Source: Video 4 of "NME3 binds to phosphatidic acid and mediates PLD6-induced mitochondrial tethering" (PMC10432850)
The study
The authors ask how NME3 binds membranes and what it does in mitochondrial dynamics, using cultured cells, liposomes and isolated mitochondria.

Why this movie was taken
It is an in vitro assay on isolated mitochondria, not whole cells. HEK293T cells were depleted of MFN1 and MFN2 by siRNA, then transfected with a matrix label, mito-YFP (green) or mito-DsRed (red; called mCherry in one passage), plus an NME3-HA plasmid or empty vector. Mitochondria were isolated, broken into smaller pieces by mild sonication, mixed in equal volumes, incubated 1 h at 30°C and imaged by confocal microscopy (63× objective). Three panels, left to right: Control (empty vector), NME3 (wild type), NME3 E40/46D (a double mutant reported earlier to impair hexamer formation). NME3 itself is not fluorescent here. The methods give 100 frames over 150 s, about 1.5 s apart; the file repeats some frames. No clock or scale bar is visible in the frames supplied.

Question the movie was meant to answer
How do red and green mitochondria move relative to each other over time, and does this differ between the three preparations?

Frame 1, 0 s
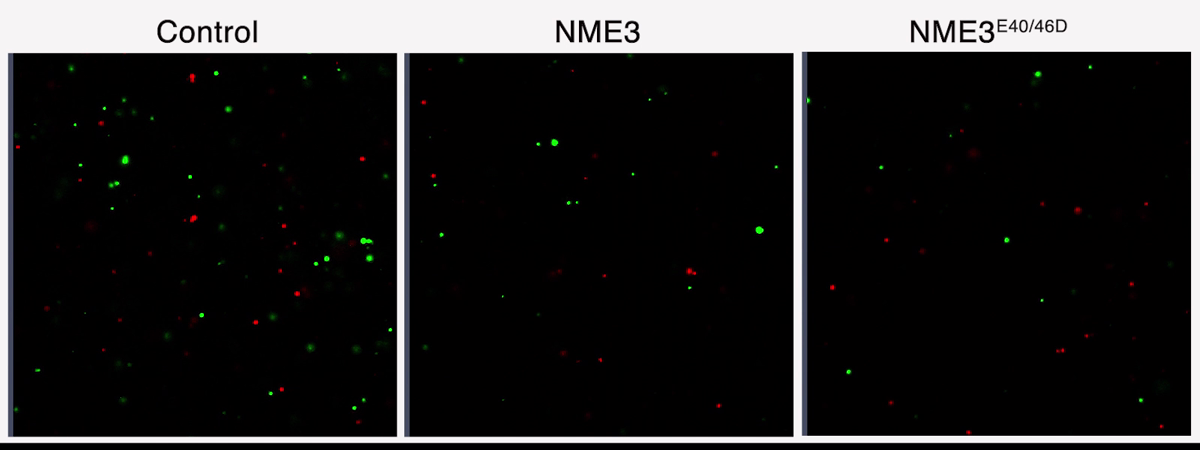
The system is a suspension of mitochondrial fragments, stripped of the cytoskeleton and motors that move mitochondria in cells, so Brownian motion and bulk drift should be what carries them. In cells, MFN1 and MFN2 normally link outer membranes and use GTP hydrolysis to fuse them. Both were knocked down here, which lowers that background and lets the assay ask whether NME3 on the outer membrane can hold two mitochondria together, and whether a mutant with impaired hexamer assembly still can. Mito-YFP and mito-DsRed sit in the matrix, so two tethered fragments should appear as adjoining labels that travel together, while matrix mixing would require inner as well as outer membrane fusion.

After an hour of incubation, most fragments in all three preparations are separate and carry one label. Many control fragments are blurred, probably because they float above or below the focal plane, and a few same-label fragments touch or clump. In the NME3 preparation, a mito-YFP fragment lies just beside a mito-DsRed one, but the control also has a close mixed pair near its lower edge. A single frame cannot separate tethering from chance proximity; shared movement over time can. The control field also holds more fragments, so raw counts of close pairs would mislead.

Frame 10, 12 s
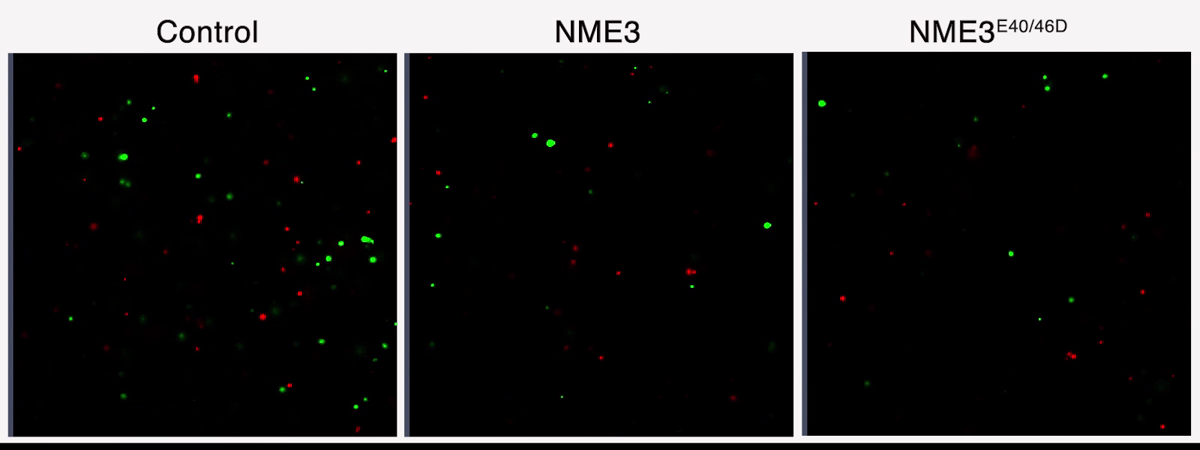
Thermal motion carries the fragments in all three preparations: small ones wander and pass in and out of focus, while several large clumps barely shift, probably because of size or settling on the glass. Many mutant fragments also drift the same way, so travelling together means tethering only if it exceeds that shared flow.

The control's mixed pair near the lower edge stays adjacent through 12 s, so lasting association is not unique to NME3; residual mitofusin or nonspecific adhesion could hold it. Another control pair overlaps briefly at the field's edge around 8 s, then no longer does by 10 s, more like a passing encounter.

In the NME3 preparation, the mito-YFP fragment remains near the mito-DsRed clump, but across a gap and beside a nearly stationary partner, so tethering is unproven. A small mito-YFP fragment drifts away from a larger one until about 5 s, then returns, arguing against a rigid link. No lasting matrix mixing is visible.

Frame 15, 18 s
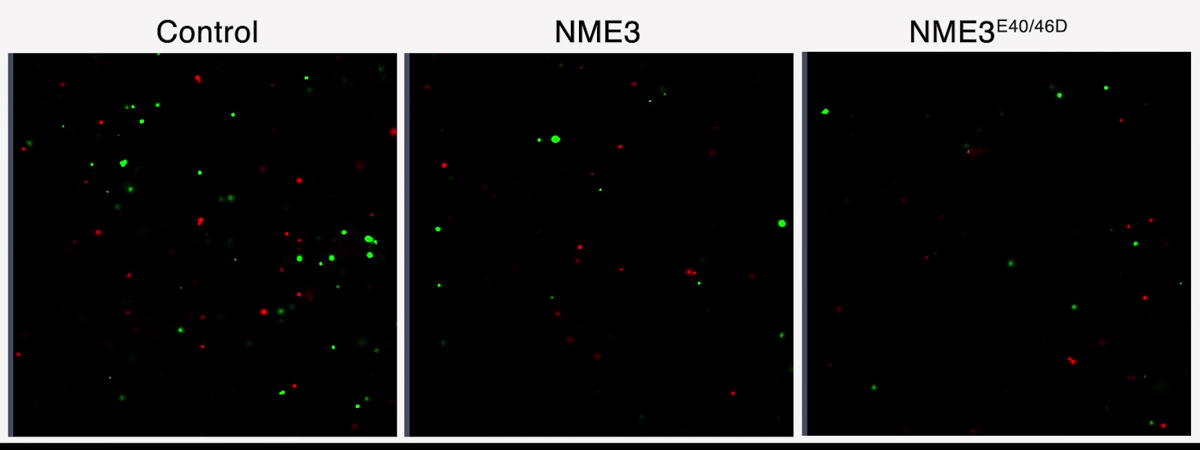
Thermal motion begins to sort lasting neighbours from passing ones. In the control, the mixed pair near the lower edge still shares the same area, but its gap has widened by 18 s, which weakens the earlier hint of stable adhesion. Another control mito-DsRed fragment has a small mito-YFP neighbour at 12 s that is faint and farther off at 14 s and then gone, probably a chance encounter ended by diffusion.

In the NME3 preparation, the mito-YFP fragment beside the mito-DsRed clump shifts partway around it at nearly the same distance, while many other fragments drift past. That fits a flexible tether, but a visible gap remains and slow diffusion could do the same.

The mutant also shows a mixed close pair near its lower corner by 15 s, still close at 18 s, as the mito-YFP partner comes into view. Proximity therefore does not separate the preparations yet, and no pair shows lasting matrix mixing.

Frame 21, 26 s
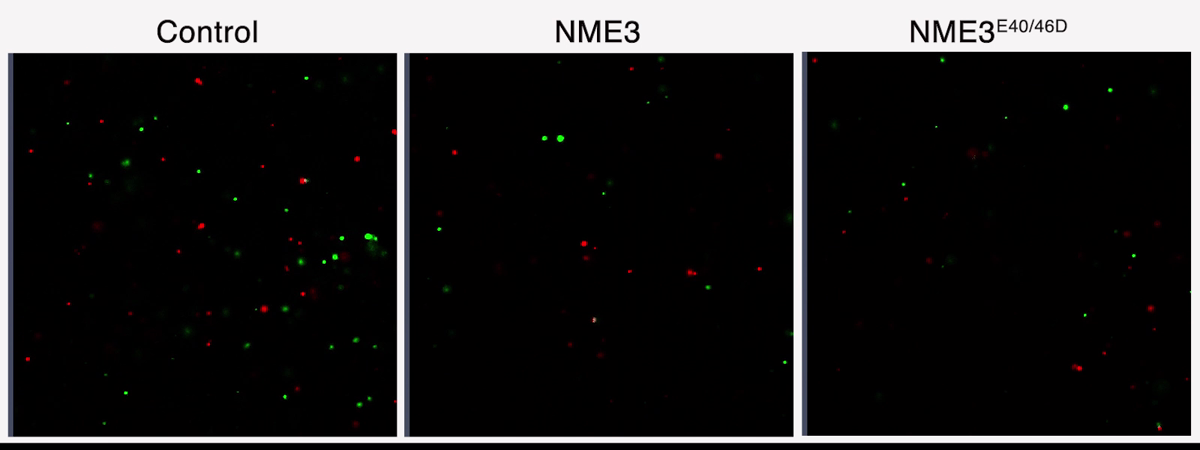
Thermal encounters now bring the two matrix labels into overlap in more than one preparation. In the control, a small mito-YFP fragment appears beside a large, almost stationary mito-DsRed fragment at 22 s, stays beside it at 23 s, and overlaps its edge by 26 s. Contact can therefore form without added NME3; whether it holds is the test.

In the NME3 preparation, a small particle carrying both labels appears near mid-field at 22-23 s and remains at 26 s. Its joining is not seen. Only a dim blur lies there at 19-21 s, and both labels then sharpen in the same place, so it probably drifted into focus as an existing pair rather than forming from two fragments meeting in view. The overlap fits close docking, but at this resolution it cannot distinguish stacked fragments from shared matrix.

The mito-YFP fragment beside the NME3 mito-DsRed clump has moved farther away, weakening the earlier idea of a flexible tether. The mutant's lower-corner pair also looks overlapped by 26 s, although its mito-DsRed signal faded in between, so its continuity is uncertain.

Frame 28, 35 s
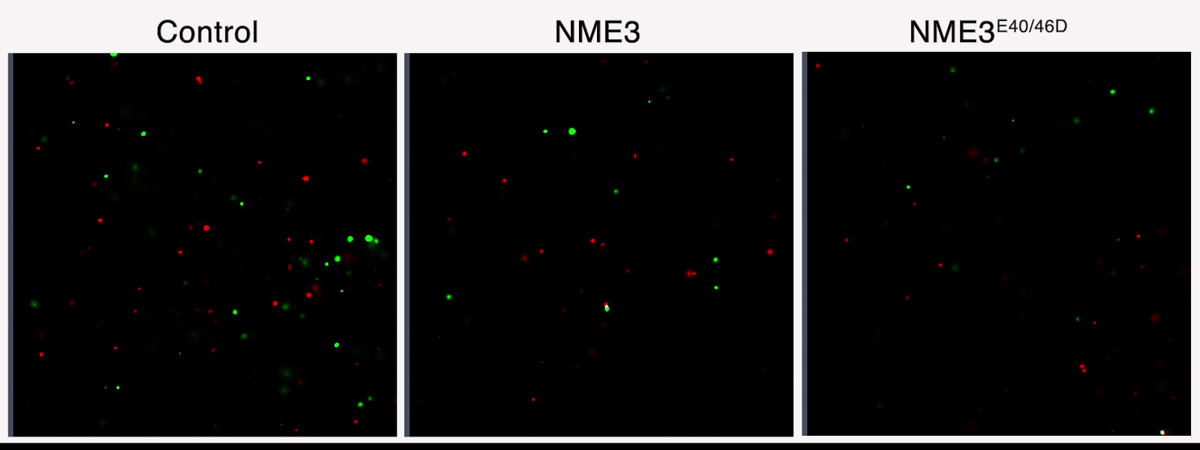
The assay now begins to separate loose, repeated collisions from lasting contact. In the control, the mito-YFP fragment that overlapped a large mito-DsRed fragment at 26 s is only a blur beside it at 27-28 s, a sharp one touches the same edge again at 29 s, and it blurs away by 31 s. Another small mito-YFP fragment touches a different mito-DsRed fragment at 27 s and is apart again by 28 s. Diffusion at slightly different depths would produce such contacts, although the return at 29 s would also fit a weak, loose attachment.

In the NME3 preparation, the doubly labelled particle dims at 27 s, probably leaving focus, is bright again from 29 s and drifts in much the same direction as its neighbours. By 35 s it resolves into adjoining mito-DsRed and mito-YFP ends with overlap between them. Two partners moving as one fits outer-membrane tethering, and the distinct ends argue against complete matrix mixing.

The mutant's corner pair lies side by side at 27 s, overlaps at 28-29 s, shows mainly mito-YFP at 31-32 s as its mito-DsRed member dims, then overlaps again at 35 s. Prolonged association without normal hexamers therefore remains possible, and one NME3 pair cannot settle the difference.

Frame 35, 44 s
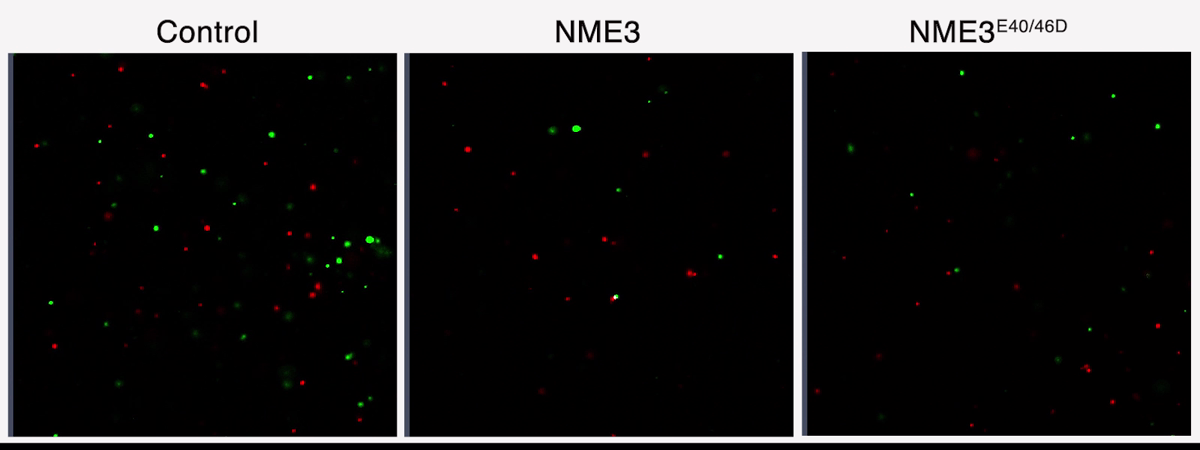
The NME3 doublet survives another nine seconds of thermal agitation, the strongest sign of tethering so far. It moves with much the same drift as its neighbours, but its two members also change orientation: mito-DsRed and mito-YFP lie end to end at 35 s, overlap strongly at 42 s, then appear side by side at 44 s along a rotated axis. The mito-DsRed signal weakens at 37 s and returns, probably because the doublet tumbles through the focal plane. Throughout, the label centres stay within about half a fragment's width of each other. Labels that overlap and then separate again suggest two docked mitochondria with distinct matrices rather than one mixed compartment. What links them is not visible, so NME3 bridging the outer membranes remains an inference.

The mutant's corner pair overlaps at 35-36 s, about 10 s after first contact, then is carried across the edge of the field, its mito-DsRed member first, so its later fate cannot be judged and its contact was not seen to break. Another mutant mixed pair draws closer but keeps a gap. In the control, no new mixed contact lasts, although two mito-DsRed fragments stay adjacent throughout, so some same-label adhesion needs no added NME3.

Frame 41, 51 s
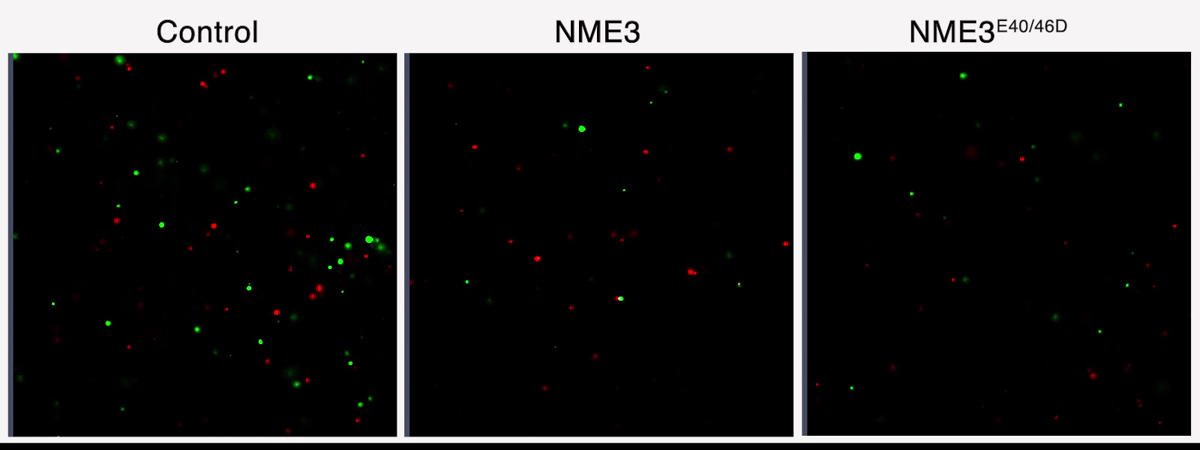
Contact lifetime, rather than contact itself, is becoming the informative difference. The NME3 doublet stays together through this interval, almost 30 s after it was first seen. Both labels drift together, slowly and in the direction of nearby fragments. They overlap strongly at 47 s, then show adjoining mito-DsRed and mito-YFP sides at 51 s. This repeated re-resolving fits two docked mitochondria tumbling while keeping separate matrices, probably tethered at their outer membranes. A second, much smaller NME3 particle near the right side also carries both labels at 51 s, untested for duration.

Control fragments still meet without added NME3. At 47 s a bright doubly labelled particle appears where mito-DsRed and mito-YFP fragments lay close together at 46 s, and a small mito-YFP fragment touches a large mito-DsRed one. Both associations are gone from view by 50 s. The second looks like a passing collision, because its large partner remains; the first could have separated or left focus.

The mutant's remaining mixed pair almost touches at 45 s, about one fragment's width between centres, then its gap widens from 46 s although both members keep drifting the same way. A close approach that opens again fits shared flow and diffusion rather than docking.

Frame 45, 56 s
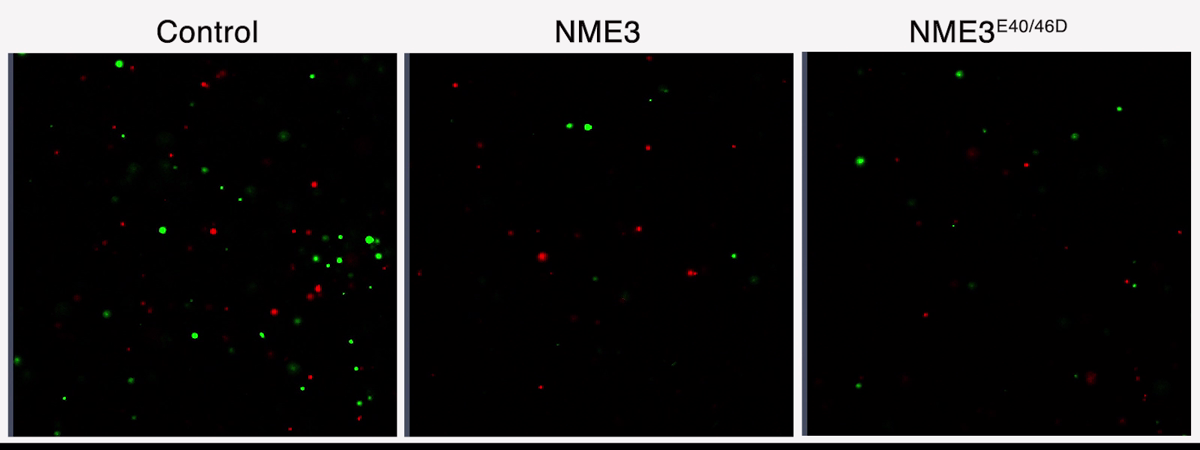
Diffusion in depth now dims the assay's best evidence, but the NME3 doublet is not seen to come apart. Mito-DsRed and mito-YFP adjoin at 53 s, both still show at 55 s, and by 56 s they remain as a faint pair in the same place and orientation. Both labels fade together without two bright partners moving apart, so the doublet is most likely leaving the focal plane intact, more than 30 s after it was first seen.

A second NME3 contact behaves differently. The small particle that carried both labels at 51-53 s gives way at 54-55 s to a blurred mito-YFP fragment with a dim mito-DsRed one apart from it, as in a passing encounter. Added NME3 therefore does not make every contact last.

In the mutant, the mixed pair that kept a gap has only a faint mito-DsRed member at 56 s, while another small mito-DsRed fragment comes to lie beside a mito-YFP fragment near the opposite edge. Without normal hexamers, fragments can still come close; whether this new pair lasts is untested.

The control shows no lasting mixed contact, but its two mito-DsRed fragments remain adjacent, and an elongated mito-YFP particle, perhaps two adhering fragments, turns as one.

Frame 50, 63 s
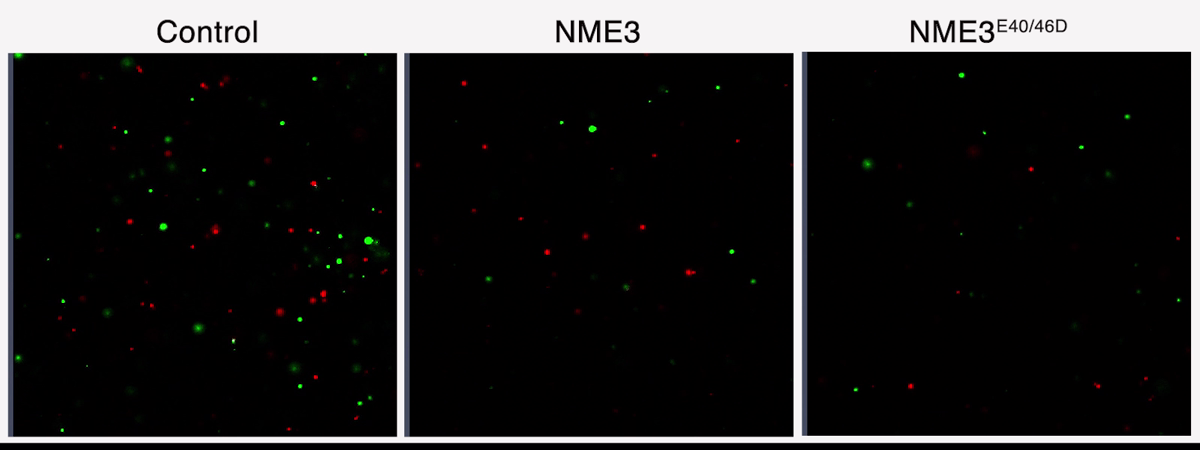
Control membranes again come together without added NME3. A mito-DsRed and a mito-YFP fragment, close neighbours at 59-62 s, give way at 63 s to a bright, doubly labelled particle, with a tiny mito-YFP fragment just beside it. A small double-label spot also appears then at the edge of a large mito-DsRed fragment. Both look like fresh contacts, but neither has been tested for duration, and the sudden overlap suggests stacking or docking rather than matrix mixing. Another control mixed pair nearly touches at 62 s, then its gap widens.

In the mutant, the edge pair stays adjacent at 59 s but cannot be followed afterward. Near mid-field, a mito-DsRed fragment reappears beside a mito-YFP one, probably the earlier gapped pair, and the gap persists to 63 s, so it is still not docked. Another small mito-YFP fragment touches a mito-DsRed one near 60 s, with no clear partner by 63 s.

The NME3 doublet is still traceable, though out of focus. A blurred mito-YFP spot continues along its path at 59-60 s and sharpens at 62-63 s with a weaker mito-DsRed trace at its edge, so the two partners probably remain together. Two neighbouring NME3 mito-YFP fragments diffuse apart, so added NME3 does not hold every close pair.

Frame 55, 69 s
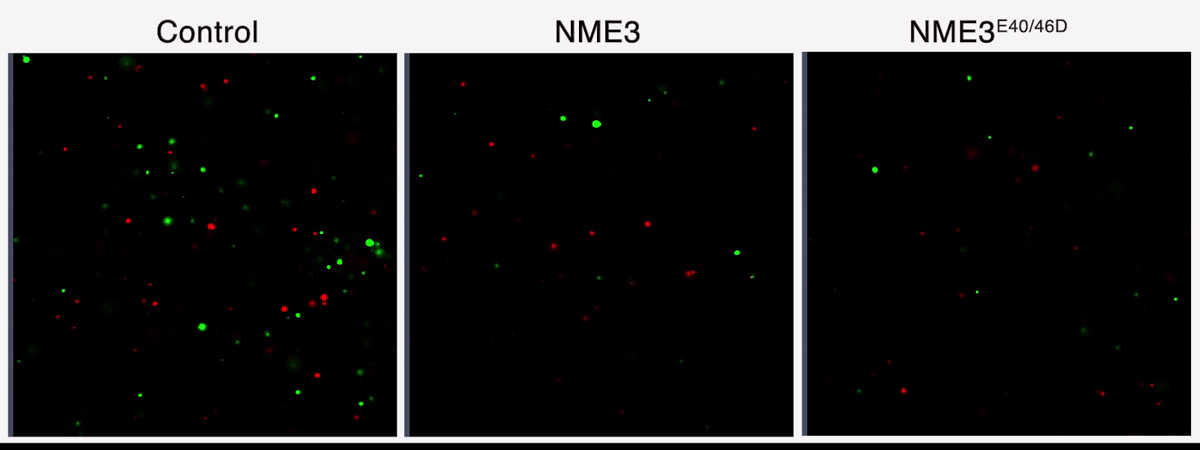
Brief contact followed by loss remains the control's pattern, as expected when diffusion brings membranes together without a durable link. The small mito-YFP partner seen at the edge of a large mito-DsRed fragment at 63 s overlaps it strongly at 64 s, sits toward one side at 67 s, is only a faint remnant at 68 s and is gone by 69 s, while the large fragment stays in focus. Five seconds or so of contact fits weak adhesion or stacking in depth. The loss of overlap without lasting mito-YFP signal in the larger fragment argues against matrix mixing. The control's other doubly labelled particle from 63 s is already dim at 64 s, with its labels drawing apart, and gone by 67-68 s.

In the NME3 preparation, the doublet stays out of focus: both labels show as one dim, blurred patch along its path at 64-69 s, with mito-DsRed slightly clearer by 69 s. No sharp fragment leaves that patch, so separation is not supported, although the signal is too weak to prove contact. The mutant's mid-field pair drifts together but keeps its gap, so docking remains unsupported.

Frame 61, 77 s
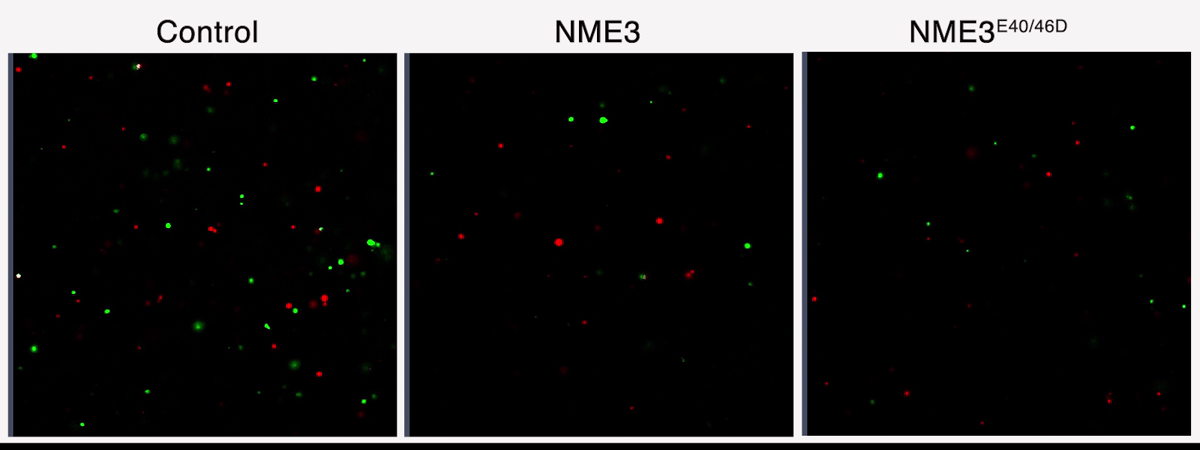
The NME3 doublet returns to focus, which shows what contact lifetime alone could not settle at 56 s. Both labels brighten together near mid-field at 74 s, at the end of the faint path followed since 56 s, and adjoin again at 76-77 s within half a fragment's width. It is therefore probably the same pair, still joined about 55 s after it was first seen, as expected of a durable outer-membrane link. Its labels remain separable, so matrix mixing gains no support.

Control membranes stay close more loosely. A mito-DsRed and a mito-YFP fragment beside each other at 69 s overlap at 71 s, resolve into separate labels at 72-76 s, and overlap again at 77 s; the returning gap argues against firm docking. Another control pair, at the field's edge, overlaps at 72 s, lies apart at 74-76 s and overlaps at 77 s. A second pair stays near contact throughout, and a bright double-label particle at 72 s has separate labels by 74 s. These behave like neighbours diffusing in and out of contact, perhaps with weak adhesion.

The mutant's gapped pair never closes, and its mito-YFP member is lost from view by 77 s.

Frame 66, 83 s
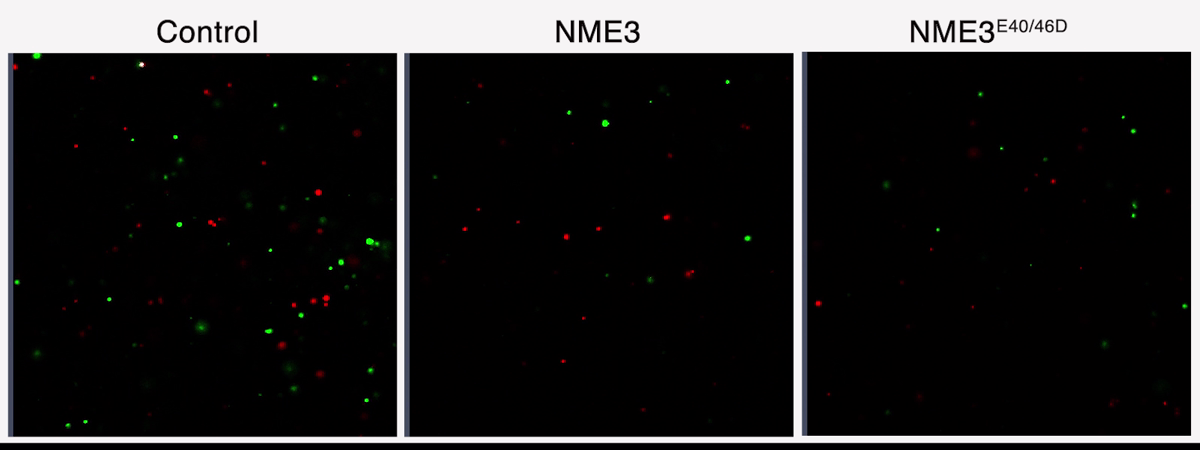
Control membranes can also hold a mixed association for several seconds without added NME3, which weakens contact lifetime as a clean difference between preparations. Near the control's upper edge, fragments that approached from a clear gap adjoin at 76 s, overlap at 77-78 s, show mainly mito-DsRed at 79 s, resolve into adjoining labels at 81 s and overlap again by 83 s. Residual mitofusin or nonspecific adhesion may suffice. The labels swing between full overlap and about a fragment's width apart, so this pair is looser than the NME3 doublet.

Other control neighbours look untethered. The pair overlapping at 77 s is apart at 78 s, nears again at 81 s and then regains its gap; the edge pair overlaps at 77-79 s before its mito-DsRed member is lost by 81 s; and the second pair noted earlier gradually separates, as expected from slow diffusion.

The NME3 doublet keeps both labels. Mito-DsRed dominates at 78 s, both blur at 79 s, they overlap brightly at 81 s, and mito-YFP dominates as it dims at 83 s. Alternation with little movement of their centres fits a docked pair turning in depth.

In the mutant, a neighbouring mito-YFP and mito-DsRed fragment drift the same way while their gap widens, consistent with shared flow rather than docking.

